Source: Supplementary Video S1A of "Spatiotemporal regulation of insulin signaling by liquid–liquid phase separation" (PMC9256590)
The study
The authors ask whether components of the insulin signalling pathway can undergo liquid-liquid phase separation, that is, form membrane-less liquid-like condensates. They chose candidates with a sequence-based predictor and then tested them in living mammalian cells and with purified proteins.

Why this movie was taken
It is one of four example movies (a-d), each of a different insulin-related protein tested with the same optogenetic assay. From the file order and the supplementary legend, this one is P47PHOX. Living Cos-7 cells (African green monkey kidney fibroblast-like) express human P47PHOX fused to GFP and to Cry2PHR, a light-sensitive domain that can self-associate in blue light (optoP47PHOX). Green shows where the fusion protein is. Cells are exposed to blue light during imaging; no insulin treatment is mentioned. Single panel with several cells in view, fluorescence microscopy. Frame interval and total duration are not stated, and no clock is printed. Scale bar 10 µm.

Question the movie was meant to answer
Does the distribution of optoP47PHOX within cells change under blue light, and if so, how, where and in which cells?

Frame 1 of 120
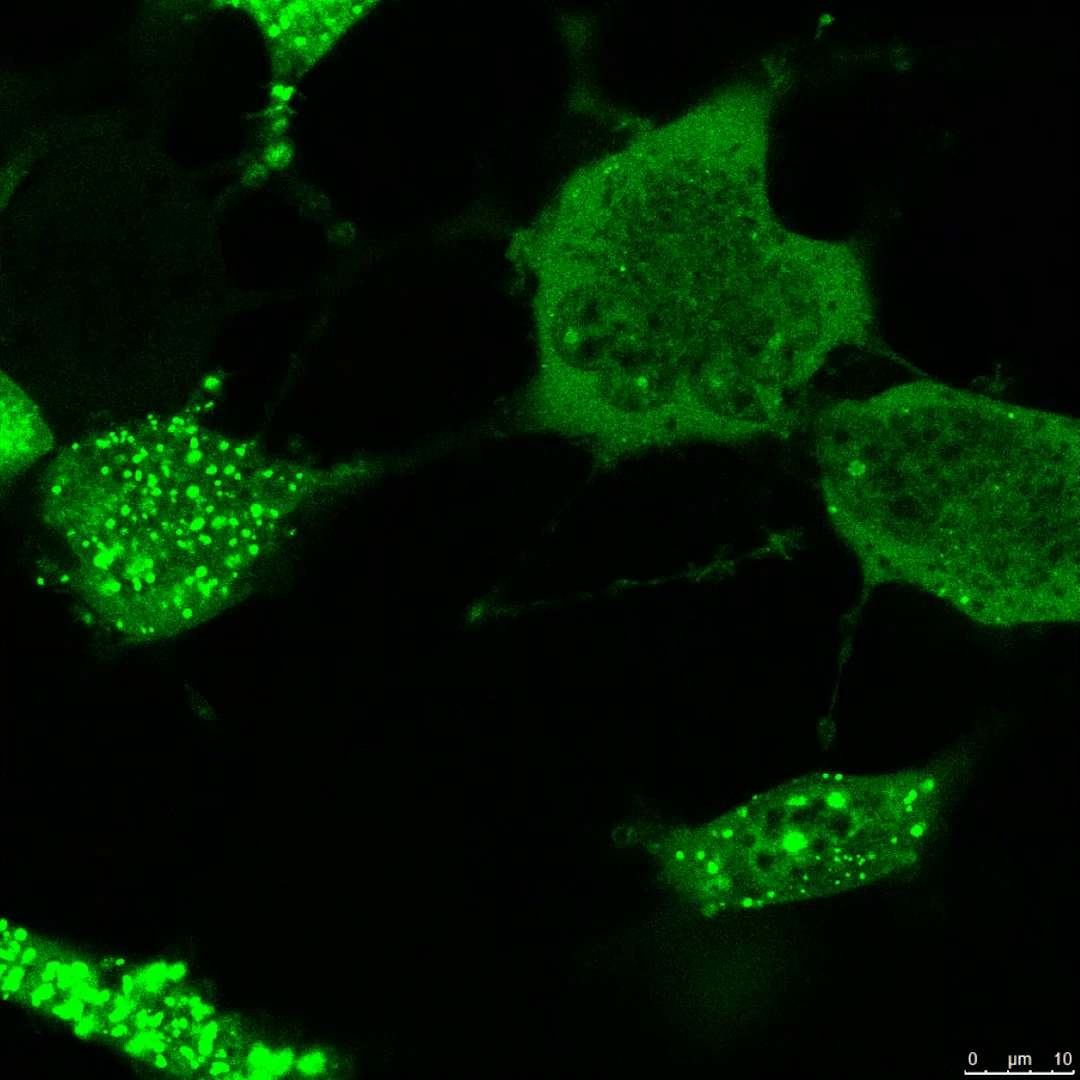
P47PHOX is a soluble organiser subunit of the NADPH oxidase. In phagocytes it normally waits in the cytosol, folded shut, until phosphorylation exposes its SH3 domains, which bind p22phox, and its PX domain, which binds membrane phosphoinositides. Here its fusion to Cry2PHR adds a light switch: blue light makes Cry2 self-associate, raising the protein's effective valency. The assay asks whether that push is enough to drive dispersed P47PHOX into condensates.

The Cos-7 cells start in two different states. Two large neighbouring cells hold optoP47PHOX mostly dispersed through the cytoplasm, with only a few small foci. Small dark spots in them are probably vacuoles that exclude it. The larger, sharply outlined lobes in the upper cell still contain much of the diffuse signal, and several hold a bright body, so they are not empty vacuoles; a lobed nucleus or swollen organelles are possible, and no marker decides. Other cells already carry many compact, bright puncta above a dilute cytoplasmic pool, and in the brightest cell, at the lower left, these are large and crowded together. That would fit concentration-dependent assembly, although the smaller cell with puncta at the lower right has a background about as bright as the dispersed cells.

The puncta may predate the movie, or may have formed quickly, since light that excites GFP also activates Cry2. One frame cannot separate liquid condensates from solid aggregates or protein gathered on endosomes. The two dispersed cells offer the clearest test of new assembly.

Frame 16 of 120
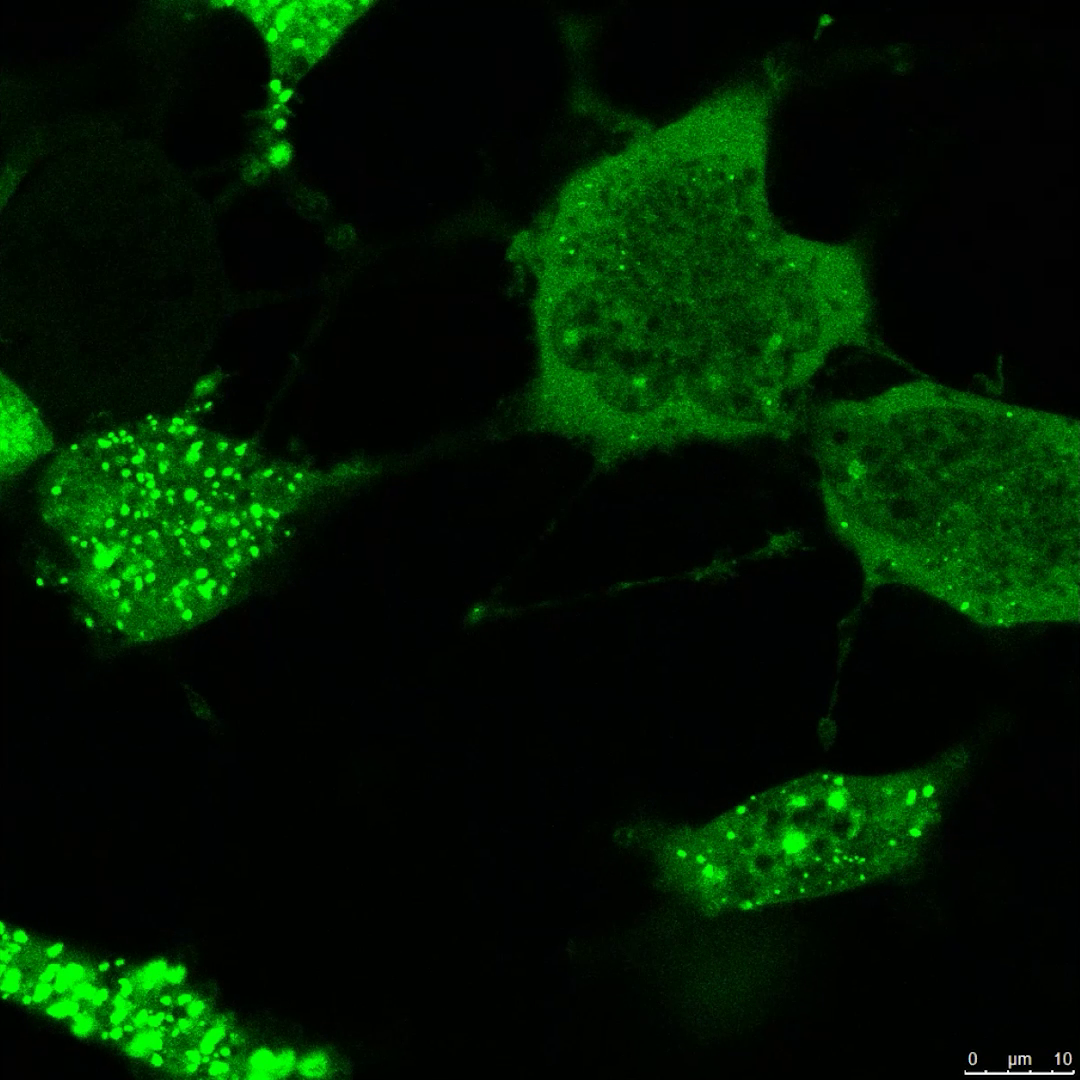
OptoP47PHOX is beginning to gather into small assemblies in the two cells that started out dispersed, though most of it is still soluble. Tiny new foci dot the cytoplasm of the large upper cell, mainly toward its periphery, and similar specks are denser in its right-hand neighbour; distinct foci rise by roughly a third in each. They are scattered rather than growing from one site, which fits local nucleation as light-activated Cry2 links P47PHOX molecules together. Small vesicles moving into the focal plane could account for some of them. The diffuse pool keeps almost exactly its starting brightness, as expected when foci this small take up little protein, and photobleaching is still negligible.

The cells that already had puncta change much less. Their bodies shift and regroup while the largest ones persist, with no clear fusion that would indicate liquid behaviour; each image is held for six frames, so fast contacts could be missed. Starting state therefore still separates the cells: blue light has so far added sparse foci to the dispersed cells without bringing them to the crowded state of the others.

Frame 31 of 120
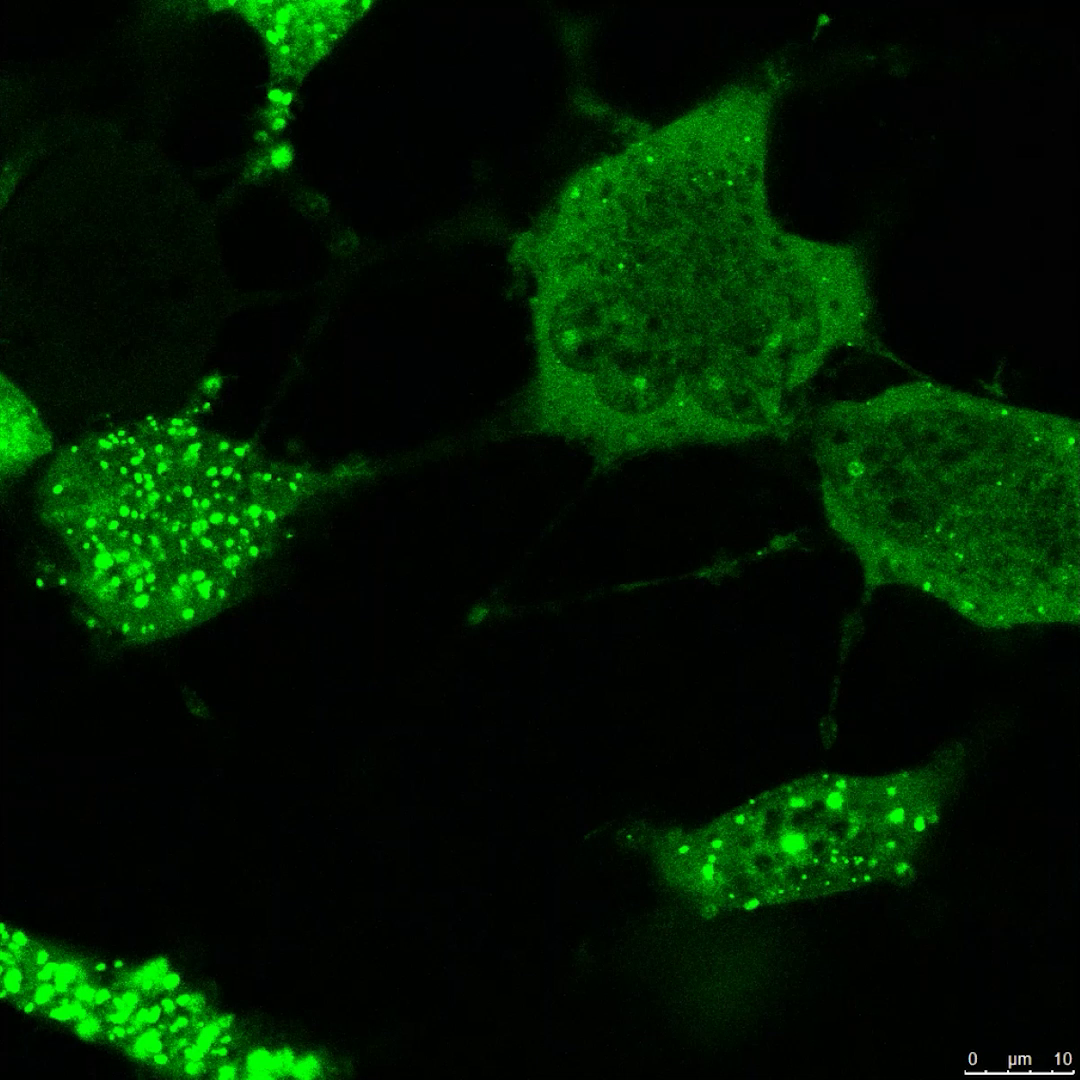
Light-driven assembly continues weakly, as brighter foci rather than more of them. In the right-hand dispersed cell, foci keep roughly the same number but hold a larger share of the signal, including spots along its lower margin; the upper cell gains little. Growth by capture of soluble protein would do this, as would foci settling into the focal plane. Both cells keep a large soluble pool.

In the smaller lower cell, puncta at the right end meet and merge in outline. A touching pair becomes one elongated body that holds about the pair's combined signal, then shortens and loses some signal. That is a candidate for coalescence of fluid bodies, although stacking in depth could look similar. Two neighbours above it also come into contact and leave a single compact body, but with less signal than the pair had, so part of that material probably left the focal plane. The largest body holds its place, which points to local transport or cytoplasmic flow as what brings the others together. In the left-hand cell an irregular cluster becomes somewhat more compact, for which shifts in depth are an equal explanation.

One structure in the right-hand dispersed cell, compact from the start, now resolves as a ring about 1.5 µm across, so some signal probably coats a vesicle, perhaps through P47PHOX's lipid-binding PX domain. Not every bright spot should be counted as a condensate.

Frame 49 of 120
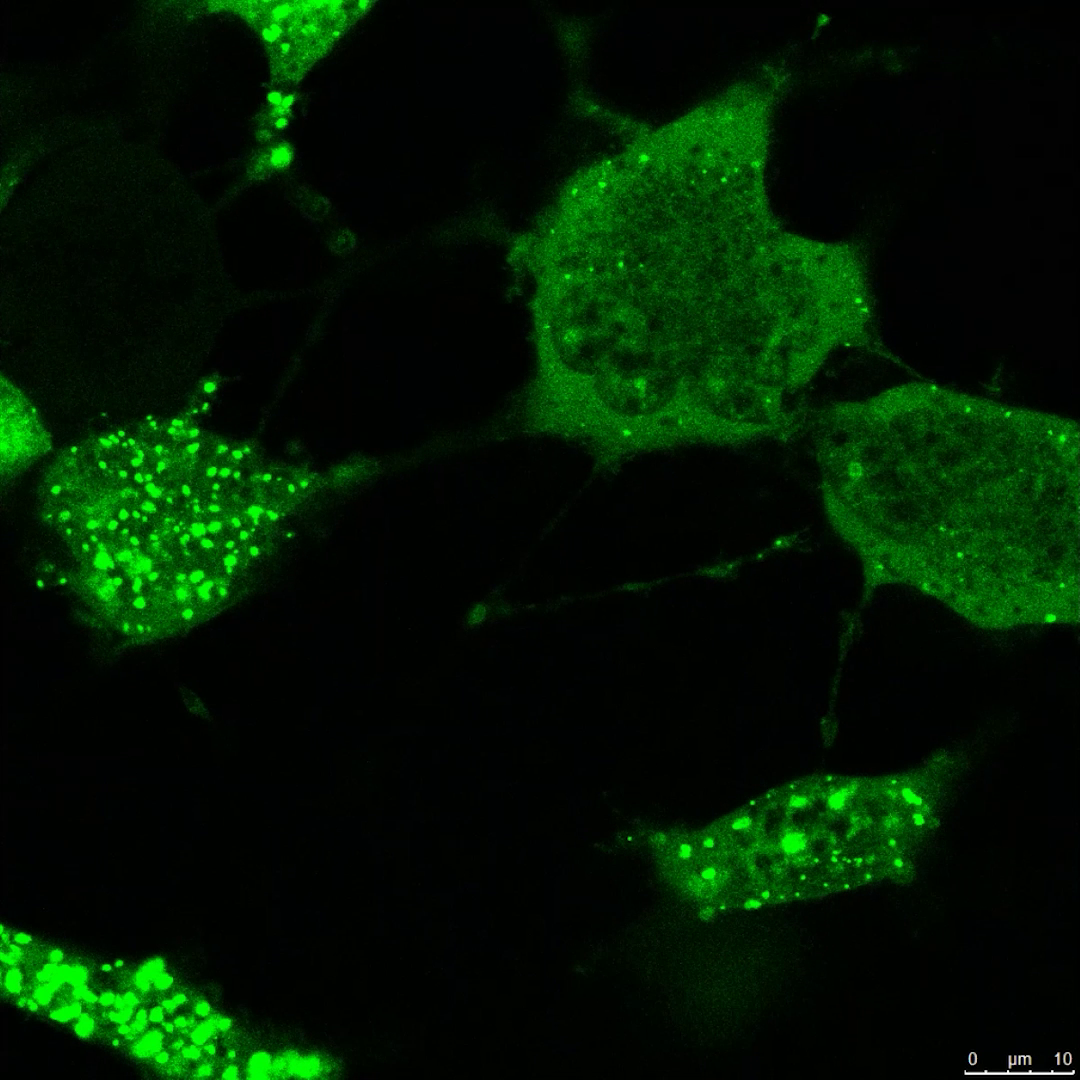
OptoP47PHOX assembly now advances mainly in the upper dispersed cell, where more foci stand out clearly above the soluble pool, including a few at its right edge. The right-hand cell does not follow: its foci become slightly fewer and dimmer, through dissolution or loss from the focal plane. Both cells still hold most of their protein dispersed, far from the crowded state. The ring in the right-hand cell persists, which supports a lasting vesicle-associated structure rather than a passing speck.

The smaller lower cell is the most active. Puncta at its right end shift and gather into an irregular, elongated group, yet they do not visibly round up into one larger drop. At its left end, a small punctum and a blurred neighbour are close together, and by the end they touch as a dumbbell. If these bodies are fluid, the dumbbell should now relax toward a sphere; if they are gel-like, coated by membrane or merely stacked, it should keep its waist. Meanwhile the largest body and a row of small foci near the lower edge hold their places, probably because vacuoles or cytoskeleton confine them.

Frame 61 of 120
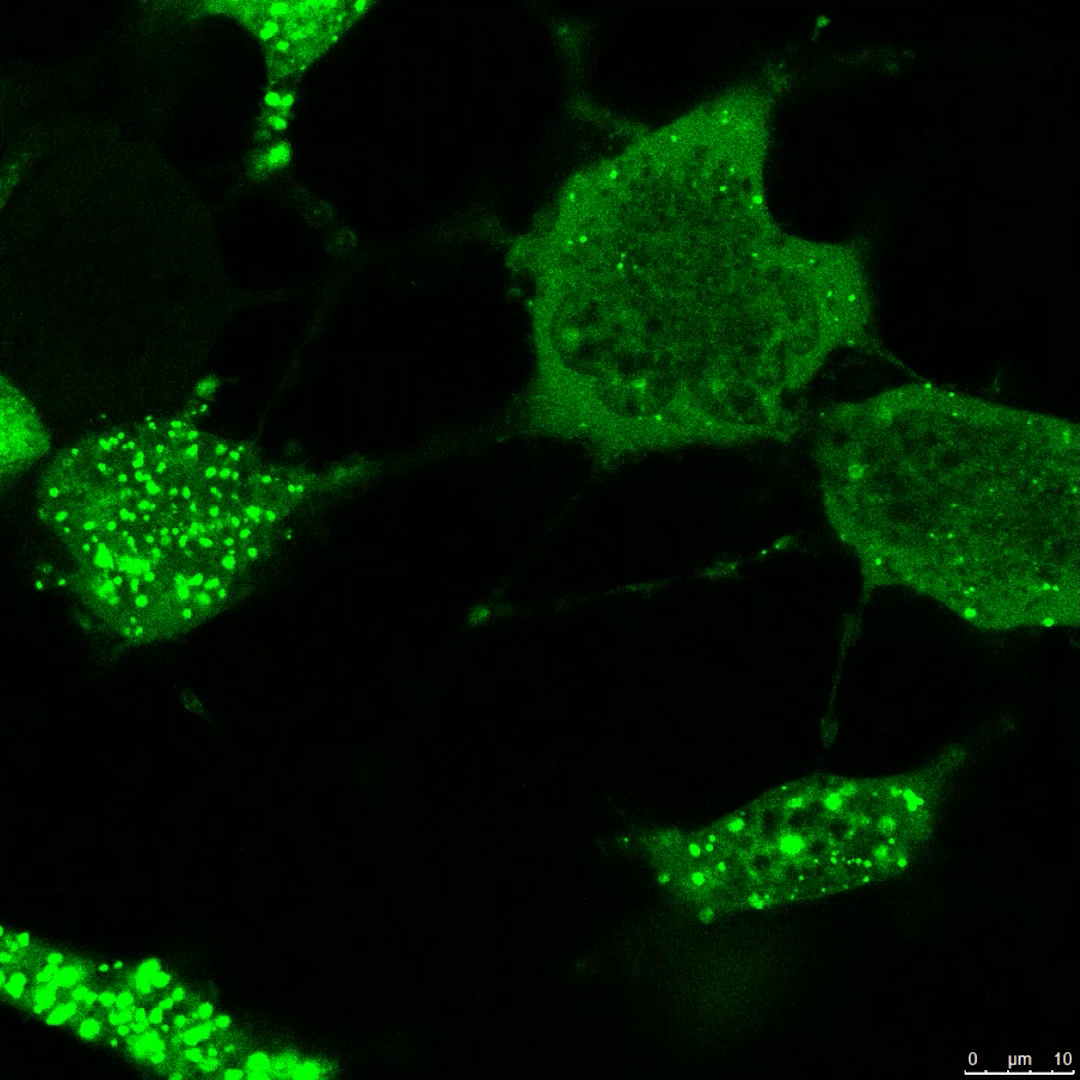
In the right-hand dispersed cell, optoP47PHOX now forms clearly more and brighter foci, and the share of signal they hold rises by about half. A small group of specks appears in its interior and then partly disperses, while two brighter foci become distinct at its lower margin. New nucleation, growth by capture of soluble protein, or arrival of existing foci from another depth could each explain this. The upper cell keeps several bright foci near its edges, without a clear rise in number. Both cells keep most of their protein soluble, so assembly remains limited.

In the smaller lower cell, the dumbbell at the left end loses its waist and becomes a single smooth body about 1.3 µm wide, with no loss of signal. Two puncta have probably fused, which is liquid-like behaviour, although one sliding behind the other cannot be excluded.

At the right end of the same cell, separate puncta draw together into one compact but lobed cluster. These have not relaxed into a sphere, which suggests slower, more viscous or tethered bodies, or contact too recent to judge. The largest body stays put, so the gathering is local, probably driven by cytoplasmic movement or transport.

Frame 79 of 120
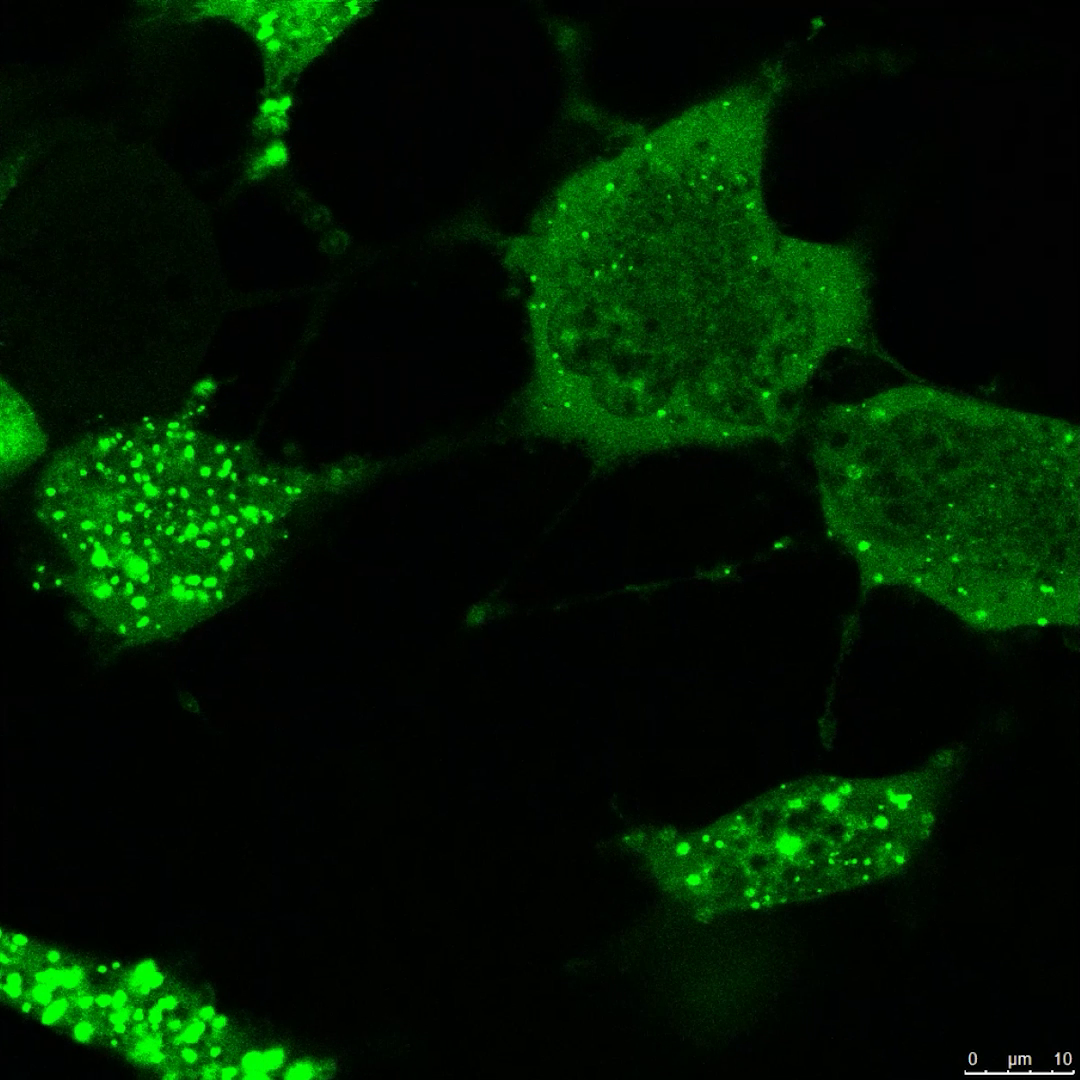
OptoP47PHOX assembly keeps growing slowly in the dispersed cells. The upper cell gains small foci, now scattered from its edges into its interior, and in the right-hand cell several line the lower margin and together hold slightly more of the protein. One near that cell's lower left edge brightens, blurs and sharpens again, so movement through the focal plane explains at least some apparent new assembly. Both cells remain mostly soluble, and the ring persists.

In the smaller lower cell, the two kinds of contact now differ. The fused body at the left end stays single and compact, as a completed merger would. The right-end cluster shifts slightly and keeps its separate lobes throughout, which weakens the idea that contact was merely too recent and favours slow-fusing, gel-like or membrane-tethered bodies there; stacking at different depths remains possible. In the narrow process of the uppermost cell, beads that were lined up now crowd into lumpier masses, probably pressed together by the confined cytoplasm. The left-hand cell's irregular cluster looks more compact, although no single fusion can be followed.

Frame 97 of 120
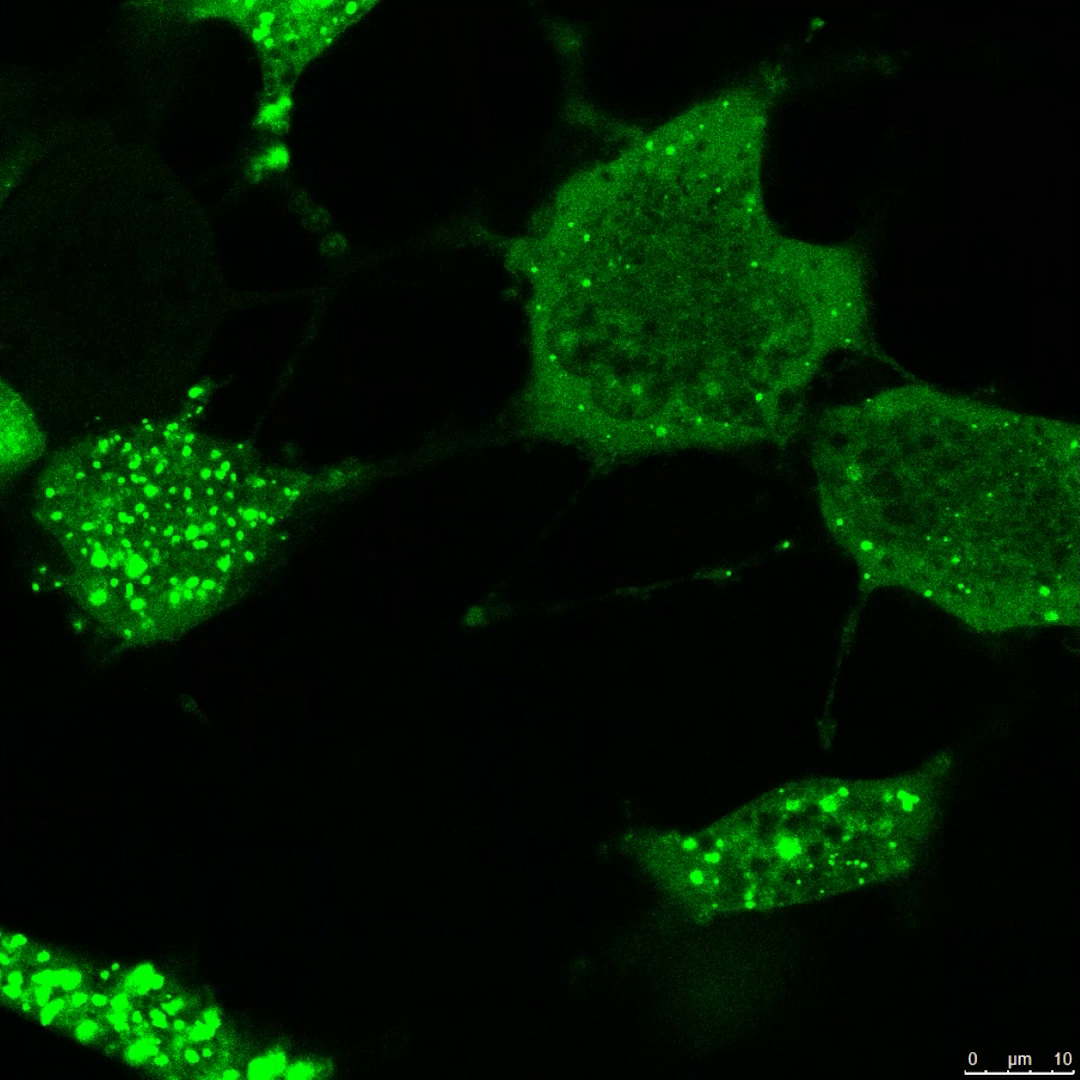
OptoP47PHOX assemblies are still being rearranged, with little further gain in the protein they hold. In the right-hand dispersed cell, an elongated, doublet-like focus near the lower margin becomes one compact, rounder spot that keeps most of the pair's signal and stays that way. This is a good second candidate for liquid-like coalescence, although two foci turning into line along the viewing axis would look similar. A nearby margin focus is lost, while another becomes distinct at the cell's left edge, so dissolution and assembly may be balancing, or foci are crossing the focal plane. The vesicle-like ring persists.

In the smaller lower cell, the right-end cluster stretches into a bar, then returns to a lobed shape as one bead at its left end comes away as a separate punctum. Its parts can therefore shift and detach, which argues against one rigid aggregate and shows that at least this bead had not fused; tethered or slow-fusing bodies remain likely. A punctum just below the cluster fades late in the interval, probably leaving focus or dissolving. Crowded puncta elsewhere largely persist.

